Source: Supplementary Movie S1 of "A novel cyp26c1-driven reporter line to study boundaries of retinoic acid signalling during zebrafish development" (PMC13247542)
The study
The authors characterise a zebrafish gene trap line, tg(gSAIGFF104A), with gal4 inserted in the third intron of cyp26c1, which encodes an enzyme that degrades retinoic acid. They describe where it drives reporters in embryos and larvae and test its response to altered retinoic acid signalling.

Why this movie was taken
To follow reporter-labelled retinal cells live, including progenitors of the ciliary marginal zone (CMZ), a reservoir of multipotent retinal progenitors. A live, anaesthetised tg(gSAIGFF104A; UAS:GFP) embryo was imaged by light sheet in lateral view from 54 hours post fertilization, every 3 min for 12 h. Tracking used maximum intensity projections of z-stacks (171 µm, 0.42 µm sections). GFP (green) marks cells in which the line is or was active. Large dashed line: eye border; small dashed line: lens border. Coloured dots and lines: individually tracked cells and their paths. In the matching figure, anterior is to the upper right. Clock in minutes; scale bar 20 µm.

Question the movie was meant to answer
How do GFP-labelled cells, including CMZ progenitors, behave in the retina over this period?

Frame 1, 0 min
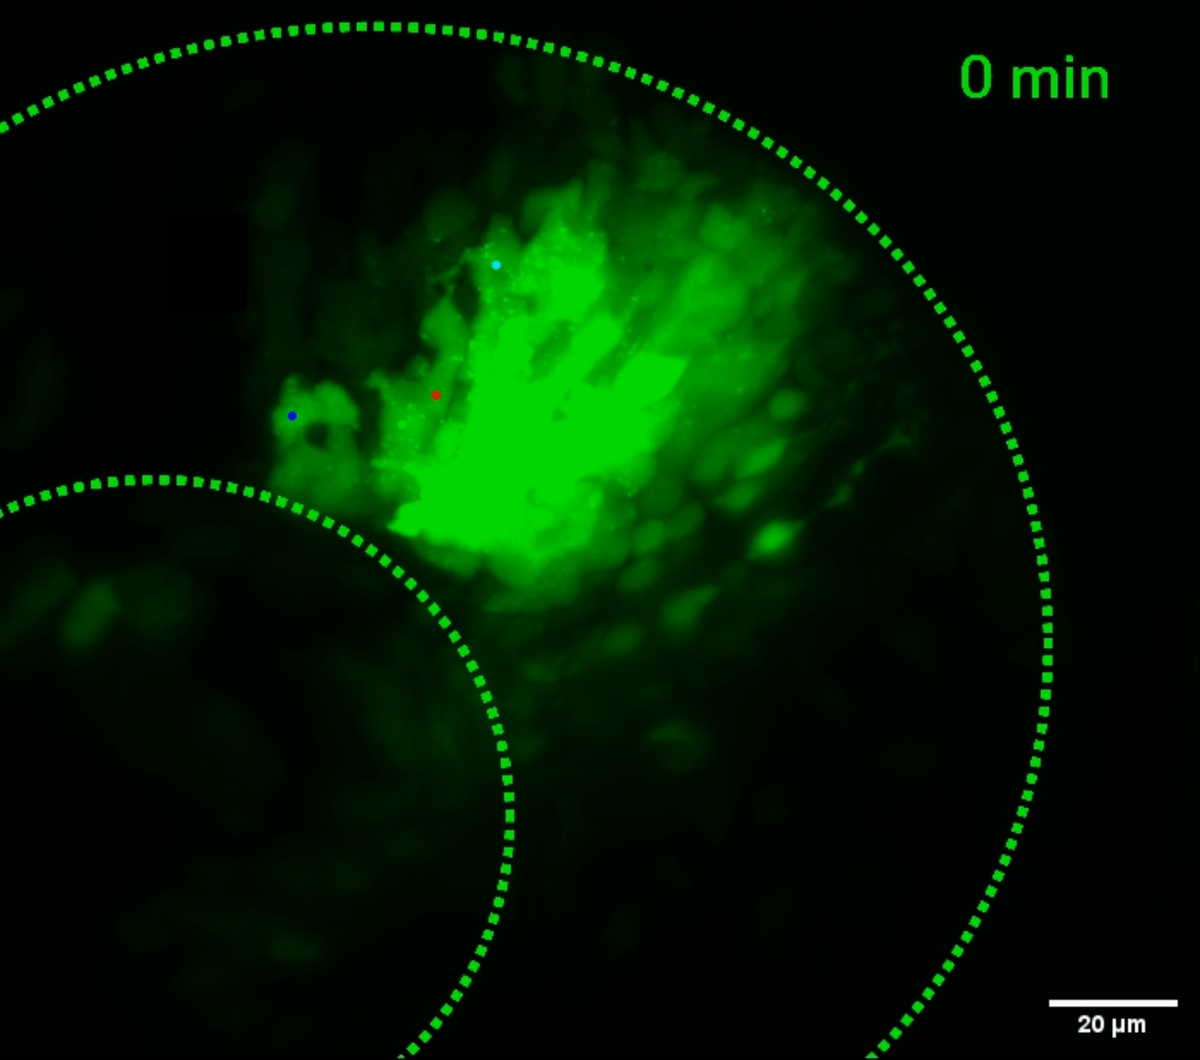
The embryonic retina is laid out around the lens, with most of its neurons and glia already forming at 54 hours. In zebrafish, multipotent progenitors in the ciliary marginal zone (CMZ), the rim beside the lens, keep dividing and add new cells to the retina. Retinoic acid helps pattern the eye, and Cyp26 enzymes degrade it, creating zones of low signalling. Here Gal4 from the cyp26c1 locus drives GFP. Because Gal4 and GFP persist, a labelled cell may have the locus active now or may have inherited GFP from its earlier activity. The experiment asks whether these cells stay put, move or divide.

At the start, labelled cells form a sector running from the lens border toward the outer eye, on the anterior side if the matching figure's orientation applies, while most of the retina is dim. This suggests regional rather than retina-wide activity of the line. Many cells are elongated along the sector, as neuroepithelial progenitors or differentiating retinal cells would be, and one nearby cell carries a thin process, suggesting a neuron. A looser cluster beside the lens, including one tracked cell, lies where CMZ progenitors are expected. A second tracked cell lies in a speckled group between this cluster and the sector, and two more sit along the sector's edge. Projection overlays different depths, so position alone cannot settle identity.

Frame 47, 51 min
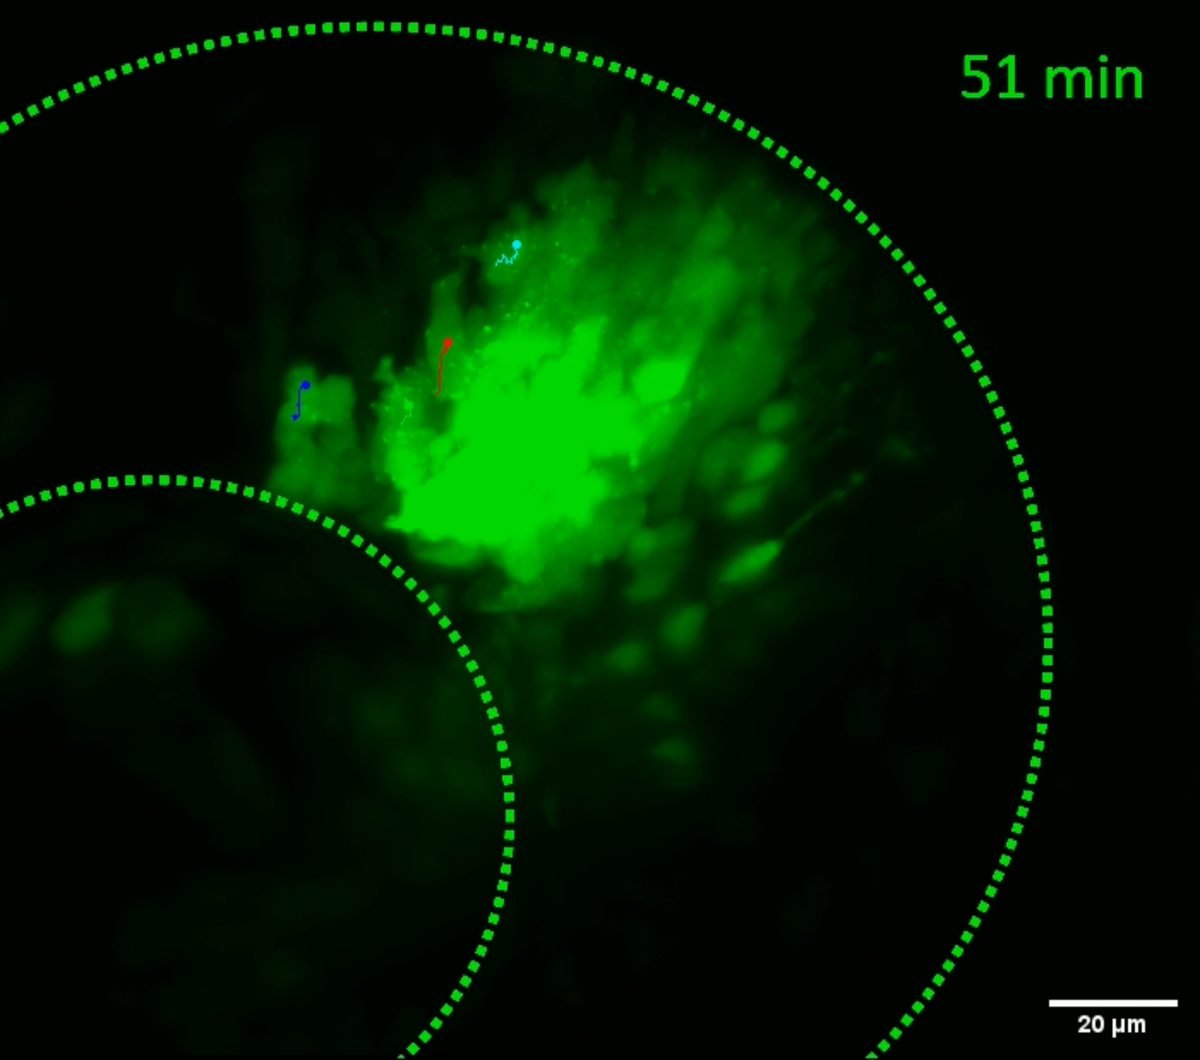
The labelled retinal cells are shifting short distances within an otherwise stable sector, and none of the four tracked cells visibly divides. The cell on the sector's edge nearer the lens moves steadily away from the lens, about 8 µm in 51 minutes. The cell in the loose cluster beside the lens, a likely CMZ progenitor, stays nearly still for the first 15 minutes or so, then moves about 5 µm, much of it late. The speckled-group cell moves about 4 µm outward in the first half hour, then hovers, and the outermost cell jitters and drifts 4–5 µm.

Because the neuron-like cell's body moves the opposite way, about 3 µm and mostly toward the lens, uniform drift of the eye cannot explain everything; tissue deformation still could. Its process tip moves only half as far, so the process lengthens slightly. In retinal neuroepithelia, nuclei move apically, away from the lens, before mitosis. The outward paths would fit that, but also cell-body translocation or displacement by neighbours; only a division would favour the first. The outer sector dims while cells on the opposite flank brighten, so bleaching alone is not enough; promoter activity or a depth change could contribute.

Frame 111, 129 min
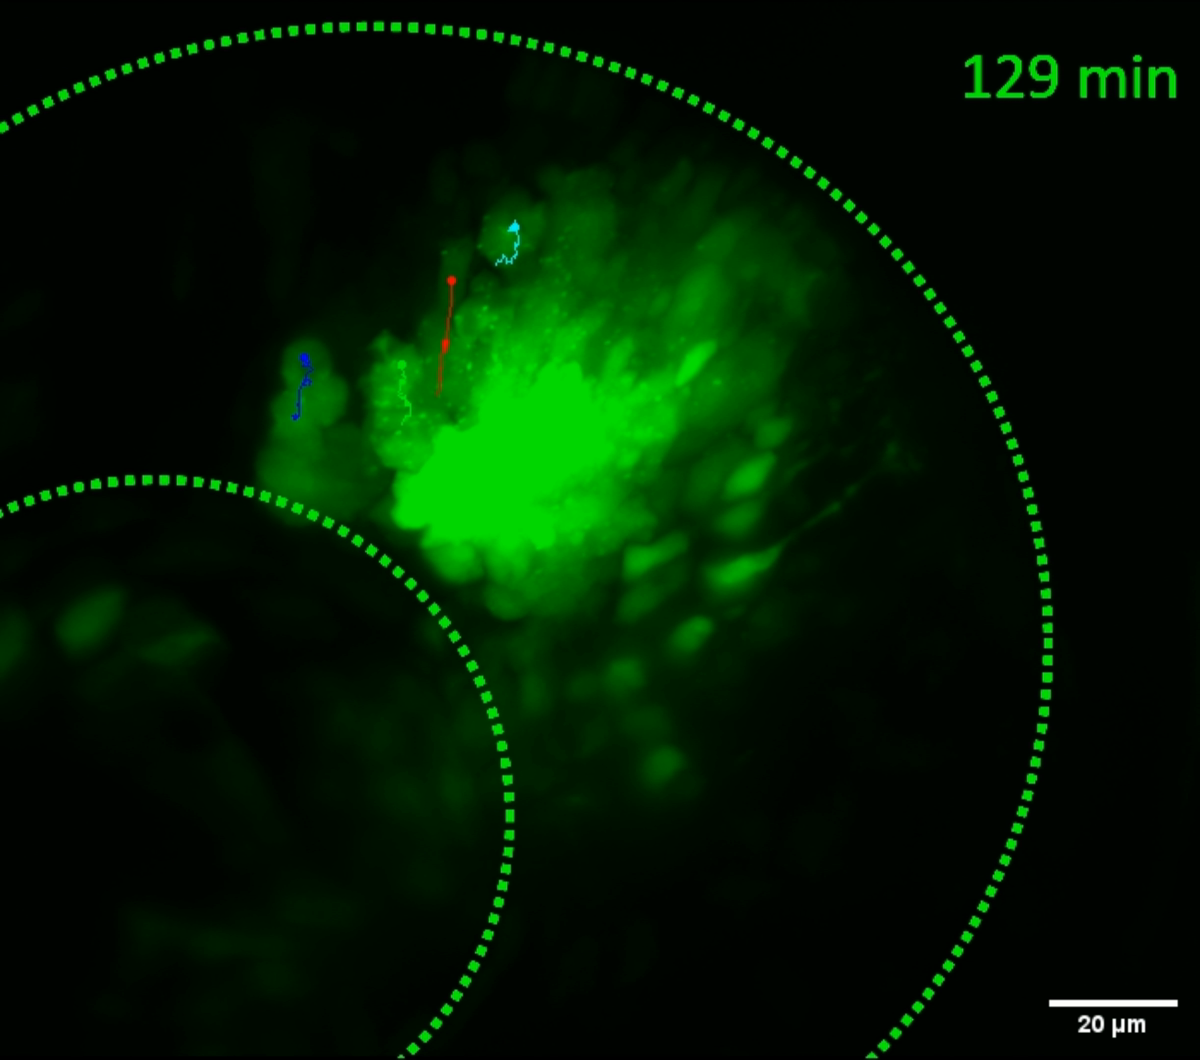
The labelled cells beside the lens keep moving outward, but each on its own schedule, which points to cell-by-cell movement more than drift or stretching of the tissue. The sector-edge cell pauses for about 50 minutes, then travels roughly 10 µm between 102 and 129 minutes. A thin process already extended outward from it during the pause, so the cell body is probably translocating along its own process. In the zebrafish retina, nuclei make fast apical runs lasting 5–30 minutes before dividing (PMC2791877), whereas young inhibitory neurons average only 3–4 µm per hour (PMC4529032). This dash of about 20 µm per hour therefore looks premitotic, although other neuron types could behave differently.

The speckled-group cell moves about 6 µm, mostly after 90 minutes, the likely CMZ cell about 4 µm, and the outermost tracked cell about 3 µm, mostly by 75 minutes. That outer cell now looks round; mitotic rounding is possible, but it stays single for nearly an hour. The neuron-like cell's body edges about 3 µm further toward the lens. A neighbour does the same and the tip of its process drifts about 2 µm, so local tissue deformation or collective movement probably contributes.

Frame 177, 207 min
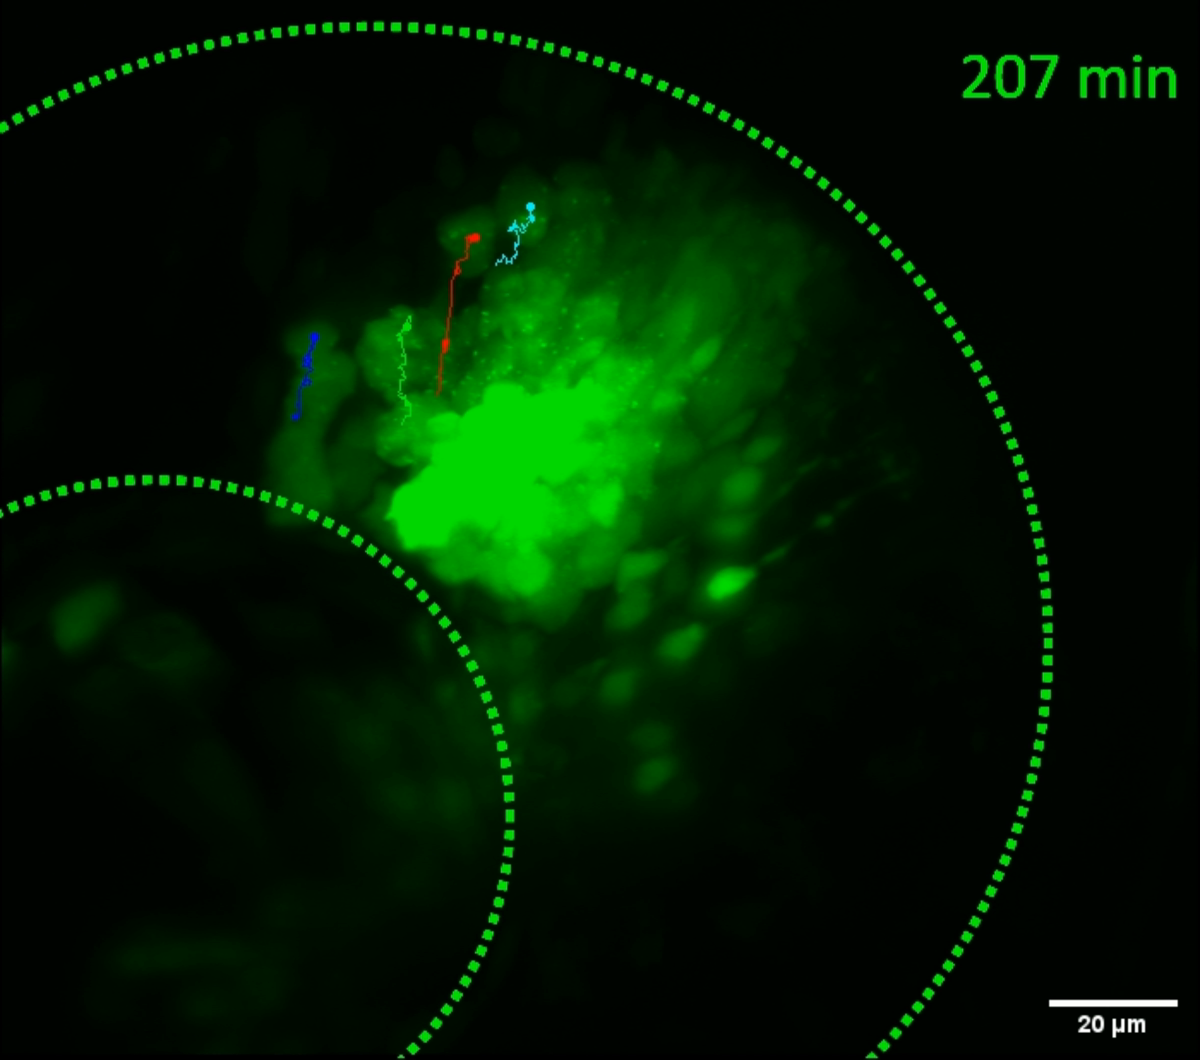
Two of the tracked retinal cells round up after moving outward, as progenitors do when they enter mitosis, and one of them probably divides. The speckled-group cell advances about 6 µm overall. Its body rounds to about 7 µm from about 170 to 185 minutes, and by about 189 minutes two round lobes of 5–6 µm sit side by side in its place. Both then become wedge-shaped, and the track continues in the region of one of them. Rounding followed by two smaller, similar bodies within minutes fits cytokinesis; two cells sliding apart in projection remains an alternative.

The fast sector-edge cell covers about 6 µm by 168 minutes, then under 2 µm in the next 39. From about 164 to 182 minutes it forms a broad, rounded body some 9 µm across on a thin process trailing toward the lens. A fast outward run followed by rounding with the basal process retained fits apical nuclear migration into mitosis, but no cleavage can be followed here.

The likely CMZ cell moves about 4 µm, mostly after 168 minutes, and a strand now links its cluster to the lens border, possibly a trailing basal attachment. The neuron-like cell's body moves nearly 5 µm, mostly lensward, and its process tip about half as far. The beaded process is therefore drawn out by about 3 µm, with its outer end following rather than fixed.

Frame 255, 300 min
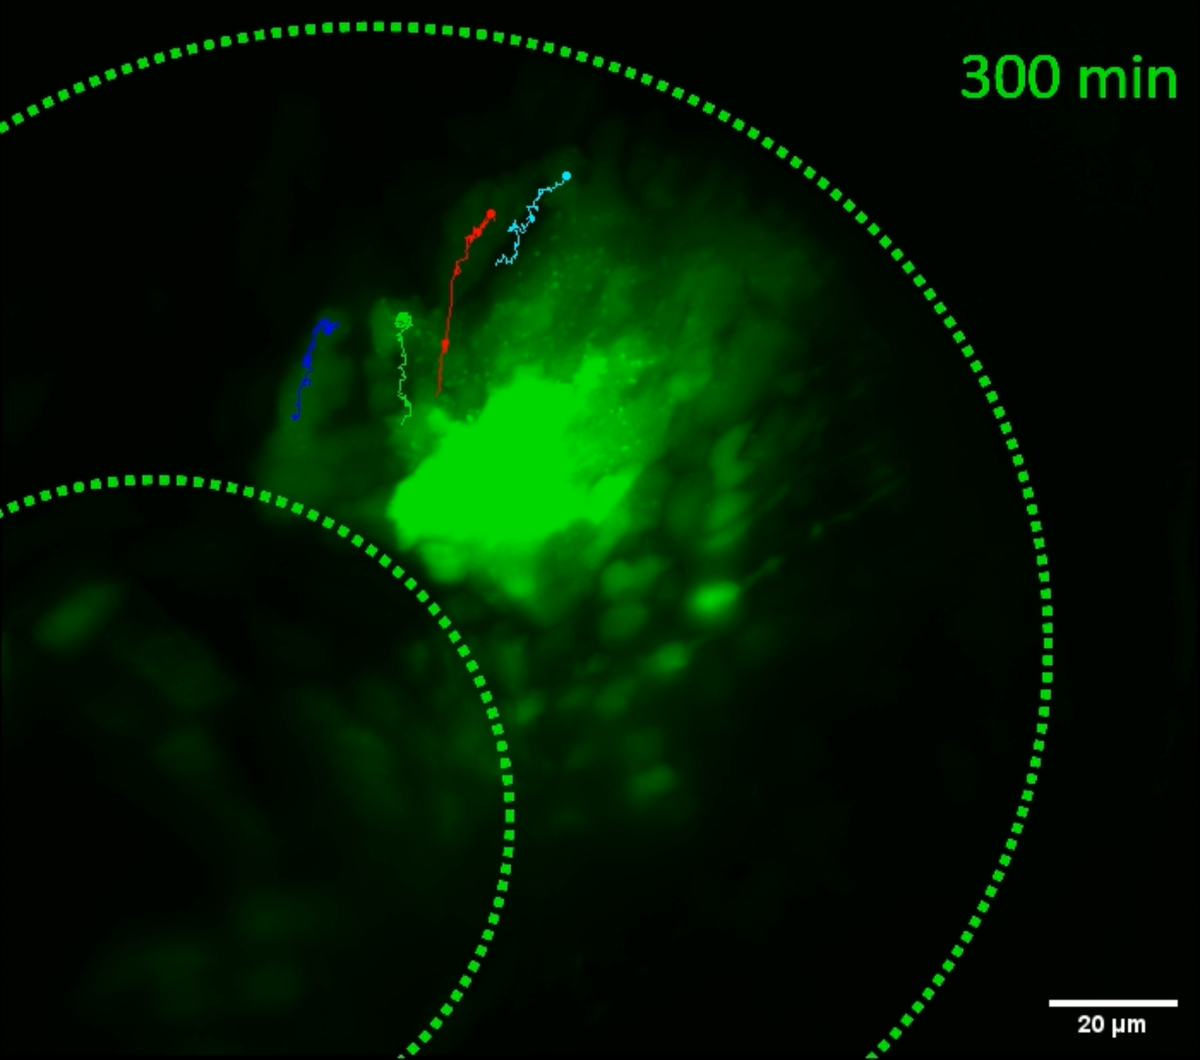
The labelled retinal cells now differ in their activity: some pause while others keep moving. The speckled-group cell has almost stopped, hovering within about 1 µm, and the likely CMZ cell adds only about 2 µm before wavering sideways near its new position. The outermost tracked cell does the opposite, travelling roughly 7 µm outward, its longest run so far. Such independent timing argues against tissue growth simply carrying them all.

The fast sector-edge cell stays nearly still until about 270 minutes, then moves outward again, covering most of its 4–5 µm after that. During the still period its rounded body gives way to a lobed one: by about 240 minutes two bodies appear end to end, and by 264 minutes the labelled outline spans about 10 by 16 µm, clearly larger than the rounded body before it. Two daughters after mitosis would look like this, but a neighbour overlapping in projection would too, so a division is possible rather than shown.

On the other flank, the neuron-like cell and its nearest neighbours shift lensward by about 3–4 µm, again together. The tip of its process follows almost as far, so the neuron now seems to be carried as a whole rather than stretched from a fixed outer end.

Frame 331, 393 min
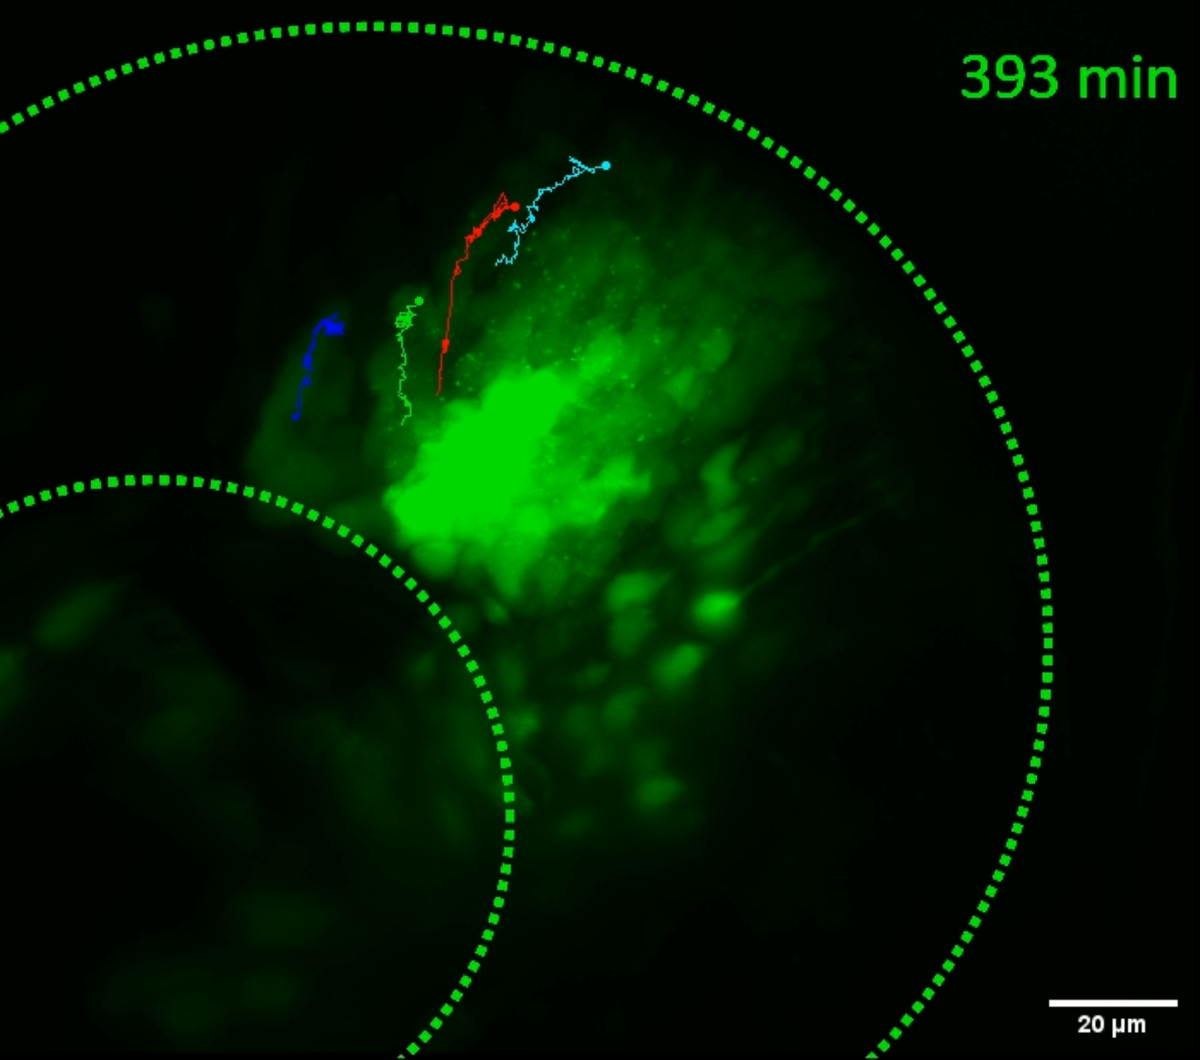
The labelled retinal cells are moving less directly outward and wandering more from side to side. The outermost tracked cell goes about 3 µm along its path by 345 minutes, slips back about 2 µm, then runs 4–5 µm after 375 minutes, much of it sideways across the retina. The fast sector-edge cell advances slightly until about 345 minutes, then wavers and shifts sideways, netting about 4 µm. Such reversals do not look like a committed apical run to mitosis, and no tracked cell visibly divides. They do not show that the cells are postmitotic either: in the zebrafish retina, progenitor nuclei between divisions also move stochastically (PMC2791877).

The likely CMZ cell stays within about 2 µm, but the speckled-group cell moves 3–4 µm, mostly after 375 minutes, so its stop was only a pause. Three cells shift the same way late, so some shared tissue movement may contribute, though the neuron-like cell does not join it.

The sector's bright core shrinks while several flank cells brighten slightly. Uniform bleaching cannot explain both; changes in GFP level, cell rearrangement or depth could. The neuron-like cell's process keeps its length of about 32 µm, and its tip shifts along with the cell body, so the neuron neither grows nor retracts detectably.

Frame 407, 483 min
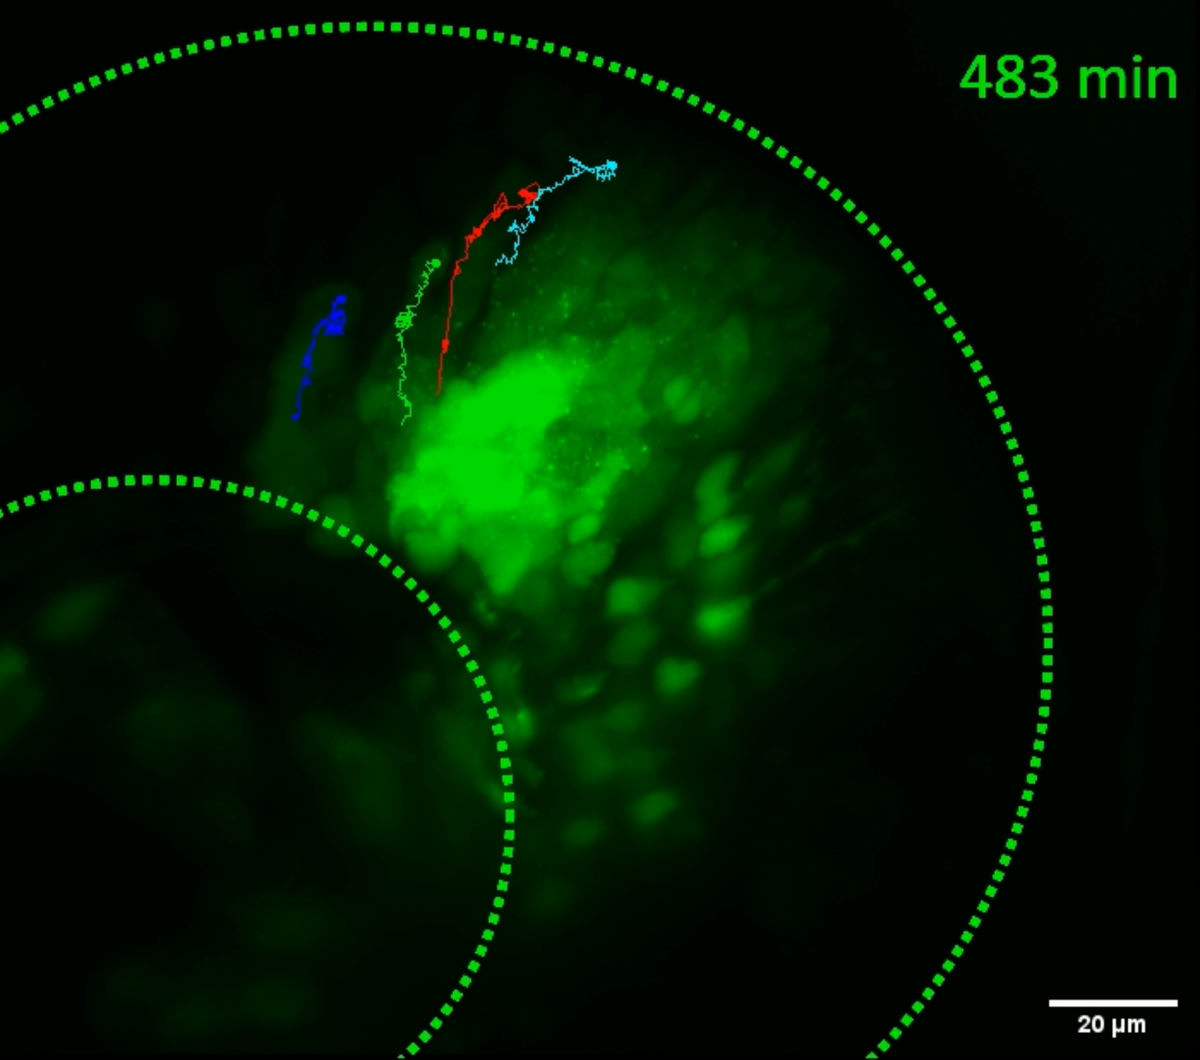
The labelled retinal cells now behave according to position: the two tracked cells nearer the lens resume outward travel, while the two further out hover. The speckled-group cell moves about 6 µm, fastest between roughly 408 and 438 minutes. The likely CMZ cell wavers until about 438 minutes, then gains most of its 4–5 µm. The fast sector-edge cell makes a brief excursion and slips partly back, netting 2–3 µm, while the outermost cell nets only about 1 µm. This weakens the shared drift I suggested earlier. The outer pair may be reaching their layer, but earlier pauses proved temporary. No tracked cell visibly divides.

The bright core loses signal mainly after 438 minutes, so rounded cells become distinguishable along its lens side and flank. Falling GFP, cells spreading apart or a depth change could all do this; the still-bright flank cells argue against uniform bleaching. The neuron-like cell and its neighbour shift about 2 µm together, with its process still extending outward, which again suggests shared tissue deformation.

